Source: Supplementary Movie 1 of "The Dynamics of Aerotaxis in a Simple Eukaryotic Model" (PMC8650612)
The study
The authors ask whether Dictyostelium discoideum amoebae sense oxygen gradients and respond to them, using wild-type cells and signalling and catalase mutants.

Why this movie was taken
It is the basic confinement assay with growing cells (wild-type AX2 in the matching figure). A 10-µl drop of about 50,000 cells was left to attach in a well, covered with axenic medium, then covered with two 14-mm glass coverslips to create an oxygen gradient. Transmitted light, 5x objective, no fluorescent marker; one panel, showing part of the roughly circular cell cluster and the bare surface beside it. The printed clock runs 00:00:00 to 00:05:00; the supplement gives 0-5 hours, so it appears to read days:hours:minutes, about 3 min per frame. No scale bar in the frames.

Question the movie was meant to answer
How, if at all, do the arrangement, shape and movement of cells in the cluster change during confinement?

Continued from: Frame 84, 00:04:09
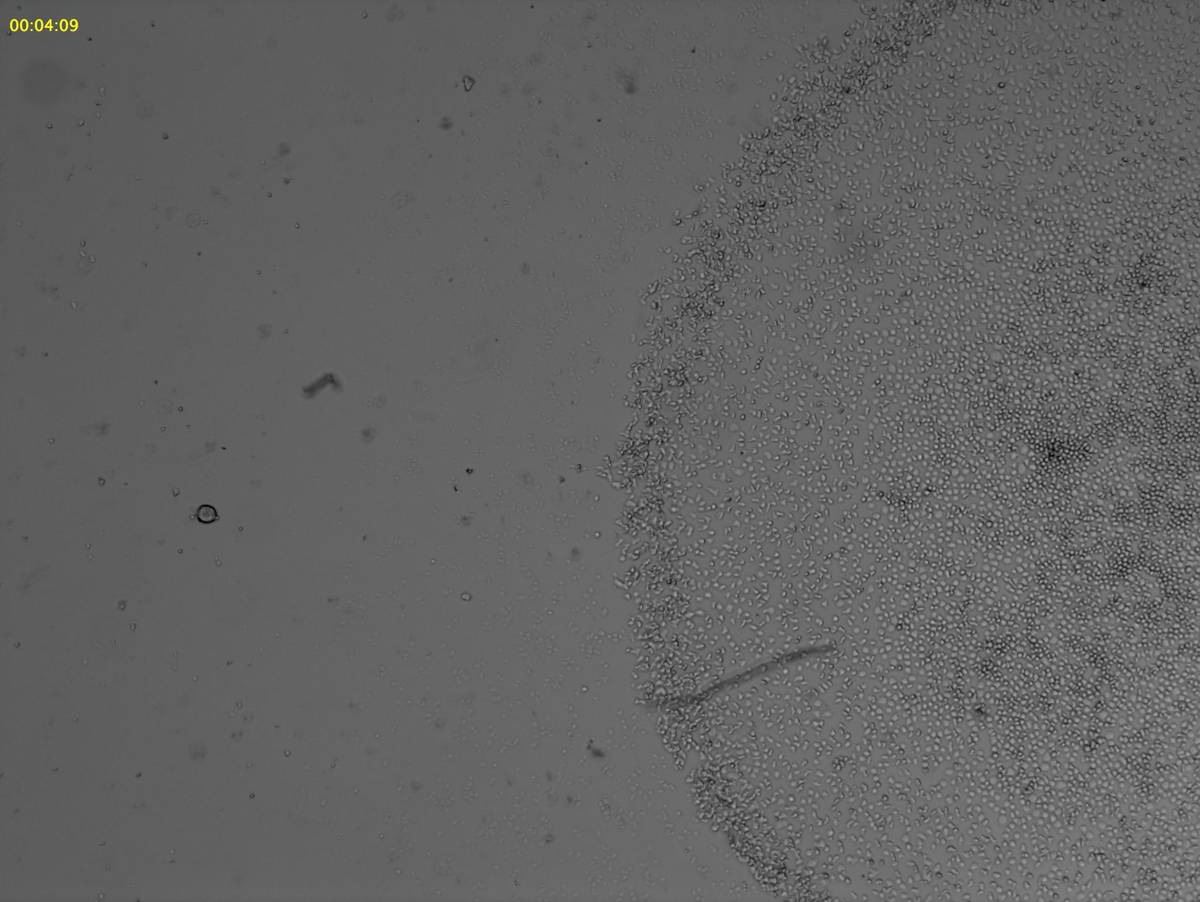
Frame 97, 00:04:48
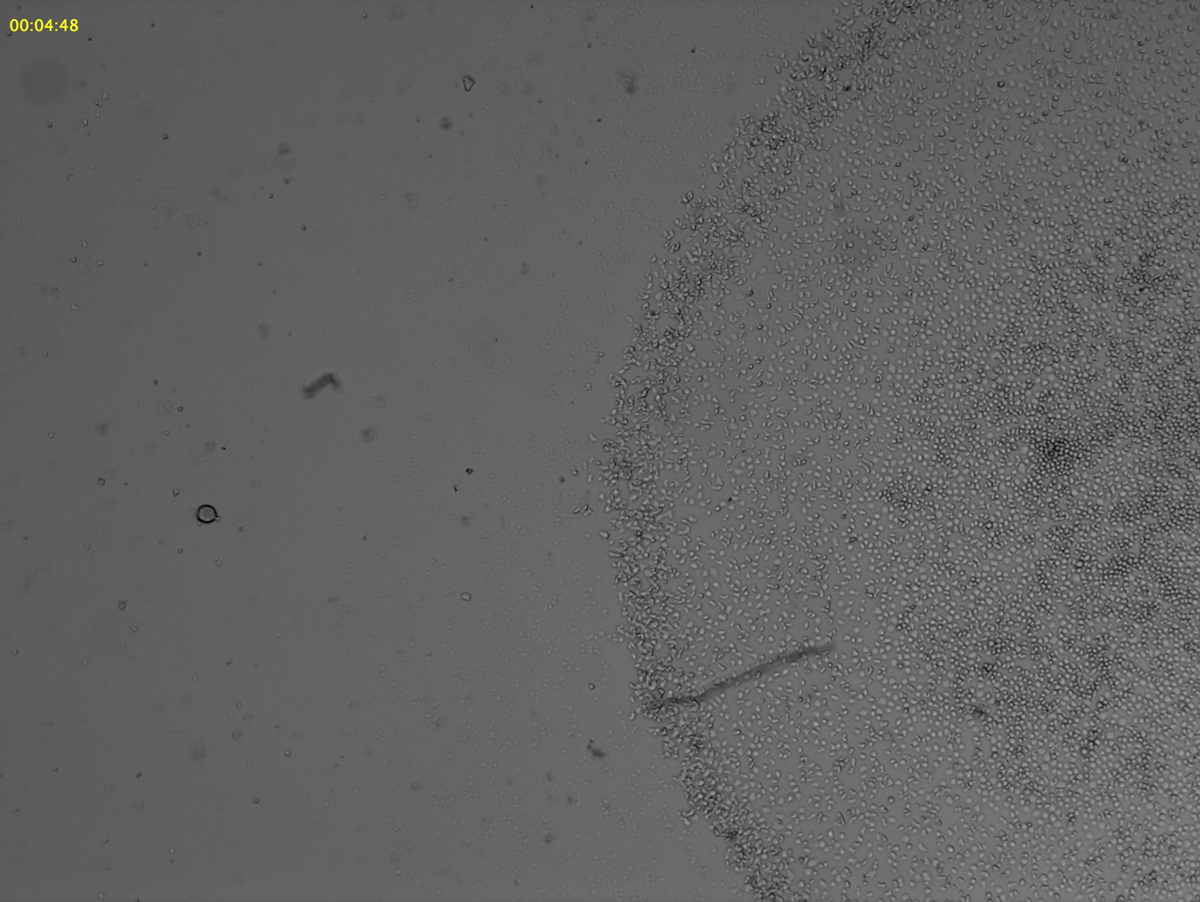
The ring keeps migrating at nearly the same pace, its crowded band moving outward by about another two cell lengths without obviously slowing. The small group that protruded from the front at 4:09 did not run away: the front has evened out around it, and only a few amoebae now sit just ahead. This is consistent with leaders losing their cue and being overtaken, although the group could also have dispersed or turned back, since its members cannot be followed. Dark clusters within the band keep changing place and shape, so its cells are probably reshuffling instead of moving as a fixed sheet.

Behind it, the sparse zone widens again and is mixed. About half of its amoebae hold their place for 12 minutes or more, while others, often elongated, crawl between them. In the packed core nearly all cells and clumps stay put. Motility therefore falls sharply at the ring's rear edge. Over nearly five hours, confinement has seen a disordered patch become a travelling ring, a thinned, slowed trail and a largely static core. Respiration maintaining a moving oxygen gradient explains this well; in a similar assay, oxygen films showed the ring tracking a fixed low oxygen level [PMC8378850]. Neither oxygen nor another self-generated cue is reported here.

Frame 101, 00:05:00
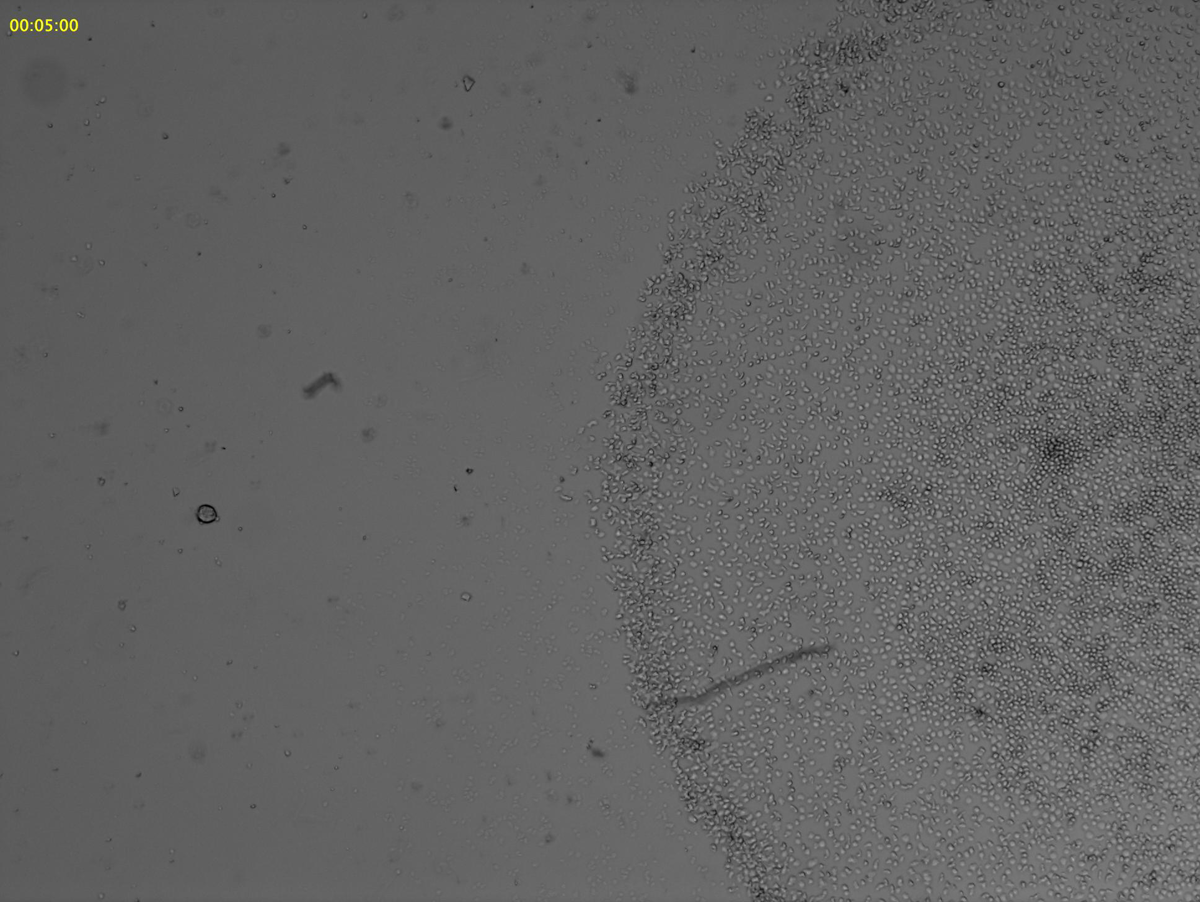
The ring is still migrating at the end of the recording, but in these 12 minutes it advances by no more than about one cell length, as expected from its earlier pace, so there is no sign that it has stalled. Its amoebae are much busier than that drift suggests: dark clusters within the band break up and re-form elsewhere within minutes, and almost no cell keeps its place. This strengthens the idea that cells move rapidly and in varied directions, with only a small net outward bias, although individuals cannot be followed reliably at this interval.

A few amoebae sit just beyond the front but stay within a few cell lengths of it, consistent with leaders losing their cue. In the sparse trail, about half of the cells hold their place throughout these 12 minutes while the rest, often elongated, still crawl without visibly emptying the zone. Failure to keep up therefore probably reflects both lost motility and, in the cells that still crawl, weak directional bias. Over four-fifths of the packed core appears to stay put. Confinement thus coincides with sustained collective outward movement, but this movie alone cannot establish oxygen as the cue.

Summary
Crawling, respiring Dictyostelium amoebae share a thin fluid layer that probably receives oxygen mainly from distant coverslip edges, so the patch should deplete oxygen most strongly inside. At 0 h the cells are scattered singly and in clumps, with no common orientation. Interior cells become rounder, paler and evenly spaced and stop crawling, the deepest within 3–6 min; this arrest sweeps outward, fast for about 20 min and then more slowly, while the margin hardly moves. Irregular, mobile outer cells begin to concentrate around 1 h 33 min, link into an arc by 2 h 12 min and form a narrow ring by 2 h 51 min, shifting about four or five cell lengths per 40 min. The ring then drifts onto bare surface until 5 h at roughly two cell lengths per 40 min, leaving a sparse, slowed trail and a packed, nearly static core. A gradient renewed by the ring's own respiration would explain this: cells toward the rear sense it and move outward, while leaders lose the cue and are overtaken. Oxygen was not measured here; in a similar assay, oxygen films showed the ring following a fixed low oxygen level [PMC8378850].

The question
The movie answers clearly for arrangement and largely for shape and movement. A disordered patch becomes three zones: a crowded, outward-moving ring of active cells, a thinned trail and a dense, arrested core. Compare 0:00 with 2:51; then 2:51, 4:09 and 5:00 show the ring migrating. Interior cells round up and halt by 0:54, whereas ring cells and some trail cells remain irregular or elongated. In the last 12 minutes almost no ring cell keeps its place, about half of the trail cells do, and over four-fifths of core cells do. Individual speed and direction cannot be resolved reliably at 5x and 3-min intervals. There is no uncovered control, oxygen measurement or mutant here, so the movie cannot show that confinement or oxygen is the cause.

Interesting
1. Inner cells round up and stop well before the ring forms. In other work, respiratory block also rounds these cells [PMC8635511], yet 0.4% oxygen makes them crawl more [PMC8378850], so arrest may report near-anoxia; compression or crowding could contribute. I am confident of the sequence, not its cause. Oxygen-sensor film, imposed anoxia and re-oxygenation with an actin reporter would test it.

2. Motility drops sharply at the ring's rear edge, and the trail is mixed: about half the cells stay still, while others crawl without visibly rejoining the ring. In the companion high-resolution movie trail cells change place much more, so the slowdown probably depends on conditions such as cell density or oxygen depth. I am confident of the difference within this movie, unsure of the cause. Sparse labelling with tracking and oxygen mapping would show whether the halted cells are a persistent subtype.

3. Clump fate depends on position: two mid-patch clumps loosen or largely disperse by 2:51, while a deep one enlarges and dark patches spread through the core although most cells there hold their place. Slow motility, adhesion or cell stacking could differ with oxygen or density. I am fairly sure of the pattern, unsure of the cause. Confocal imaging, adhesion mutants and oxygen restoration would help.

